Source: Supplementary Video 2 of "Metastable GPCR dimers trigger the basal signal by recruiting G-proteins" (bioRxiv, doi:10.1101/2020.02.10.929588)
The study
The authors use single-molecule imaging in living mouse L cells to follow the β2-adrenergic receptor (β2AR), a G-protein-coupled receptor, and the stimulatory G-protein subunit Gαs, and ask how the receptor's basal signal arises without agonist.

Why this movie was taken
It is a representative dual-colour recording from the plasma membrane of a resting L cell, with no agonist or inverse agonist. Red: β2AR carrying an N-terminal ACP tag labelled with the dye ATTO594. Green: Gαs fused to mGFP. Both channels were recorded simultaneously by TIRF microscopy of the bottom membrane at 37°C and superimposed, in a single panel. Coloured circles appear to be drawn around the molecules of interest (red for receptor, green for Gαs; inferred from the frames). Single-molecule imaging was typically at 30 Hz (about 33 ms per frame); replay is slowed 45-fold, so each of the roughly seven distinct images is held for many file frames. Stated movie width 2 µm; no printed clock.

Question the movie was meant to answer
How do individual receptor and Gαs molecules move and position themselves relative to one another over time in an unstimulated cell?

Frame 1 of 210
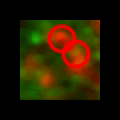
The β2-adrenergic receptor is a seven-helix protein that diffuses in the plasma membrane, while Gαs is held on the inner leaflet by lipid anchoring and its Gβγ partner. An active receptor makes Gαs exchange GDP for GTP, and Gαs-GTP then stimulates adenylyl cyclase to make cAMP. From other work, β2AR flickers into active conformations even without agonist, so a resting cell keeps a basal signal. Many GPCRs also form short-lived dimers; the D2 receptor's last about 70 ms at 37°C (PMC5913388). The experiment asks whether receptor-receptor and receptor-Gαs encounters, lasting perhaps only tens of milliseconds, could produce that signal.

Here the two tracked receptors are separate neighbours, their marked centres about 0.5 µm apart, far beyond molecular contact. The overlap of their circles therefore does not mean binding. The first is a clear ATTO594 spot; the second is only the dimmer part of an elongated signal whose brightest point lies about 0.25 µm beyond its marker, probably because another, unmarked receptor sits beside it. No Gαs is marked yet, and the brightest mGFP spot lies about 0.6 µm from the nearer receptor, so it is not engaged with it. The second receptor has some mixed signal on one side, but with so much diffuse mGFP signal around it, this cannot be called a Gαs complex. Other receptor and Gαs spots nearby suggest that random diffusion could bring partners together often.

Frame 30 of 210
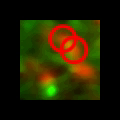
The two marked receptors draw closer by what looks like lateral diffusion in the membrane. Their marked centres go from about 0.5 to 0.4 µm apart, mostly because the second receptor moves about 0.1 µm toward the first, which barely shifts. If this is one camera frame (~33 ms), that step is ordinary: a GPCR diffusing like the D2 receptor (about 0.1 µm²/s at 37°C, PMC5913388) covers roughly 0.12 µm, so no attraction is needed. Their ATTO594 signals now run together without a dark gap, so only the tracked centres keep them apart, still beyond the 0.22 µm within which such receptor spots are scored as colocalised (PMC5913388). A bright unmarked receptor now stands clear about 0.55 µm beyond the second marker. It is probably the one that was blended into that receptor's elongated signal, so which molecule continues the second track is not fully certain.

mGFP signal now mixes with ATTO594 between the pair, perhaps from a Gαs passing beneath, but it is faint and still unmarked. The earlier bright Gαs spot is gone, and another appears about 1.4 µm away. That is too far for a lipid-anchored protein to diffuse in one frame, so it is probably a different molecule, the first having bleached, blinked or left the membrane. The new one lies about 0.3 µm from an unmarked receptor, close but not bound.

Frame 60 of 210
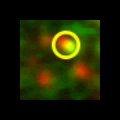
The two tracked β2ARs may now share one spot, with a Gαs beside or beneath them, a candidate for a transient receptor dimer meeting its G protein. Their separate signals have given way to one stronger, elongated ATTO594 spot between their former positions, and one marker replaces two, so the authors score them as together. There is a real alternative: a new, dimmer unmarked receptor spot appears in this same image, about 0.4 µm from where the first receptor was tracked. If that is the first receptor, it stepped away instead of pairing; 0.4 µm would be a long step, so a merger stays somewhat more likely. The bright unmarked receptor beyond the pair has barely moved, which eases the earlier doubt about track identity.

A strong mGFP signal overlaps this spot about 0.1 µm from where faint mixed signal appeared between the receptors, supporting the guess that a Gαs was already passing there. Its peak is still offset by roughly 0.1 to 0.2 µm, so co-diffusion or chance proximity remains possible; binding and nucleotide exchange are not visible.

The Gαs spot that lay near an unmarked receptor has vanished while that receptor remains. The Gαs left, bleached or blinked, with no sign of a lasting complex.

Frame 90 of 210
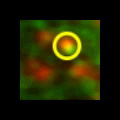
The probable receptor pair and its Gαs stay together for another image, so this is more than a one-frame crossing. If this step is one camera frame (~33 ms), a freely diffusing receptor and lipid-anchored Gαs could each wander 0.1 to 0.2 µm. Instead their shared marker shifts only about 0.04 µm, and the ATTO594 and mGFP peaks stay roughly 0.15 µm apart, perhaps slightly closer. That favours a transient complex, but weakly: the offset is still far larger than molecular contact, and one unmarked receptor is just as still while another moves about 0.15 µm, so slow or confined diffusion could also keep neighbours together.

The ATTO594 spot is now rounder, which fits two receptors unresolved within one spot, but equally a single receptor. The mGFP signal dims without disappearing, so the Gαs probably remains; a single-molecule fluctuation explains this as well as the start of departure. Nothing here reports nucleotide exchange.

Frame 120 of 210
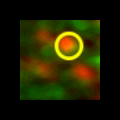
The Gαs is probably letting go of the receptors, or has gone dark beside them. The mGFP peak that sat against the receptor spot has fallen to a faint shoulder on the same side, about 0.2 µm from the ATTO594 peak, so the dimming in the last image now looks more like the start of a loss. The shared marker remains, so the authors still score the molecules as together. If these are consecutive camera frames, the clear overlap lasted only two or three images, roughly 70 to 100 ms. Bleaching or blinking of mGFP would look the same as dissociation. The brighter Gαs at the field edge, about 0.7 µm away, is probably another molecule, since some signal was already there.

The receptor spot has moved under 0.05 µm and looks stronger, so the receptors have not visibly separated. That fits a surviving dimer, but an unmarked receptor also brightened, so intensity cannot count them.

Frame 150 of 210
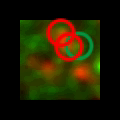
The authors' tracks now score the assembly as apart: two β2ARs and one Gαs are again followed separately. Their marker centres put the receptors about 0.4 µm apart and Gαs about 0.25 µm from the nearer one, well beyond molecular contact, though for Gαs only just beyond the 0.22 µm used to score receptor-receptor colocalisation in similar work (PMC5913388). The ATTO594 signal is dimmer and stretched along the line between the two receptor markers, as expected if two receptors are parting. It is still one continuous signal, brightest between the markers, so the receptors are not yet optically resolved. The shared marker spanned three images, about 100 ms if these are camera frames, as expected of a reversible encounter.

One receptor stays near the meeting site while the other would have moved nearly 0.4 µm, about three times a typical step for a GPCR diffusing at 0.1 µm²/s. The unmarked receptor about 0.4 µm from that receptor's new position vanishes in this same image. It had been present only while the shared marker was, so it may be the second receptor returning, in which case the shared spot held a single β2AR with Gαs. A dimer that splits remains possible, and one event cannot choose.

The mGFP under the Gαs marker is no brighter than other diffuse patches, so bleaching or a lost track is not excluded. Separation could follow Gαs activation or simple unbinding; the movie cannot distinguish them.

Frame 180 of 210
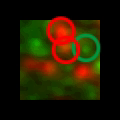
The tracks keep diverging: Gαs diffuses away from both receptors, so the encounter is over, and the receptors' marked centres drift slightly further apart. The distance between the marker centres of Gαs and the nearer β2AR roughly doubles, from 0.25 to 0.5 µm. Gαs moves about 0.18 µm and that receptor about 0.1 µm in a broadly opposite direction, both ordinary steps for membrane diffusion if this is one camera frame.

The mGFP signal is now a faint but distinct spot, no longer mixed into the receptor signal, which supports dissociation over bleaching, assuming the track follows the same molecule. That is not certain, because an unmarked Gαs elsewhere in the field is brighter.

The receptor markers separate from about 0.4 to 0.5 µm. One receptor is now a bright ATTO594 spot; the other is a dimmer extension of it, centred only about 0.35 µm away and not divided from it by a dark gap. This fits two receptors moving apart, but leaves open whether both had been in the shared spot or one is the vanished neighbour. Fluctuating brightness cannot count receptors. Whether Gαs left carrying GTP or unchanged is invisible here.

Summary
Β2AR diffuses in the plasma membrane, while Gαs is lipid-anchored beneath it; an active receptor drives GDP-GTP exchange on Gαs, which then raises cAMP. From other work, β2AR sometimes adopts active conformations without agonist. The three images with a shared marker are the 0.1 s of colocalisation the authors state, so each image is one 33 ms camera frame and the movie covers about 0.2 s. At 0 ms, two tracked receptors are neighbours about 0.5 µm apart. By 33 ms they approach to 0.4 µm, with faint mGFP signal between them. At 67 ms (frame 60), one ATTO594 spot and one shared marker replace the pair, and a strong mGFP spot overlaps its side: the authors read this as a transient receptor dimer meeting Gαs. The assembly persists at 100 ms and is still marked at 133 ms, although the mGFP has faded. At 167 ms (frame 150), two receptors and one Gαs are tracked separately, and by 200 ms Gαs is about 0.5 µm from the nearer receptor. The encounter was thus brief and reversible, lasting about 100 ms. Nucleotide exchange and cAMP were not visible.

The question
Partly. In this resting cell, β2AR and Gαs come together without added agonist, stay close for three images, then separate. Frame 1 shows separate receptors, frames 60 and 90 the clearest colocalisation, frame 120 the fading mGFP, and frames 150 and 180 the separation. The Gαs-receptor meeting is better shown than the dimer. An unmarked receptor spot about 0.4 µm away appears in frame 60 and is gone by frame 150, exactly the span of the shared marker, so one receptor may have stepped aside and returned instead of pairing. Such steps would be unusually long, but so would the dimer's parting step. About 100 ms is long for a chance overlap (about 19 ms for non-interacting receptor-sized markers) and similar to the D2 receptor dimer lifetime of 68 ms, both at 37°C (PMC5913388); β2AR dimers were reported to last about 5 s, but at 20.5°C. The ATTO594 and mGFP peaks stay 0.1 to 0.2 µm apart, so proximity is shown but binding is not. One event cannot exclude chance overlap or a track swap, fix the order of meeting, or tell how often such meetings occur or whether they cause basal signalling.

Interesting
1. An unmarked β2AR beyond the pair stays within about 0.05 µm from frame 30 to frame 180, while free diffusion at 0.1 µm²/s would carry it about 0.25 µm. It may be held by an actin-bounded compartment or a clathrin-coated structure; about a fifth of D2 receptors are likewise immobile (PMC5913388). Moderately sure it is slow; the cause is a guess. Longer tracks with clathrin labelling, or mild actin disruption, would test this.

2. The mGFP peak lies on the same side of the receptor spot in frames 60, 90 and 120. Gαs could be co-confined rather than bound. Channel misregistration could contribute, but in the authors' monomer movie the offset changes direction between successive colocalised images, so a fixed shift is unlikely to be the whole cause. Low confidence; bead calibration and a directly linked ATTO594-mGFP control would decide.

3. A bright mGFP spot present in frame 1 vanishes, and signal reappears within about 0.2 µm in frames 150 and 180, away from any marked receptor. Gαs may repeatedly visit a membrane hotspot or exchange with the cytosol, though blinking or chance arrival could explain it. Low confidence; a more photostable Gαs label, many-cell recurrence maps and an inert lipid-anchored control would test it.

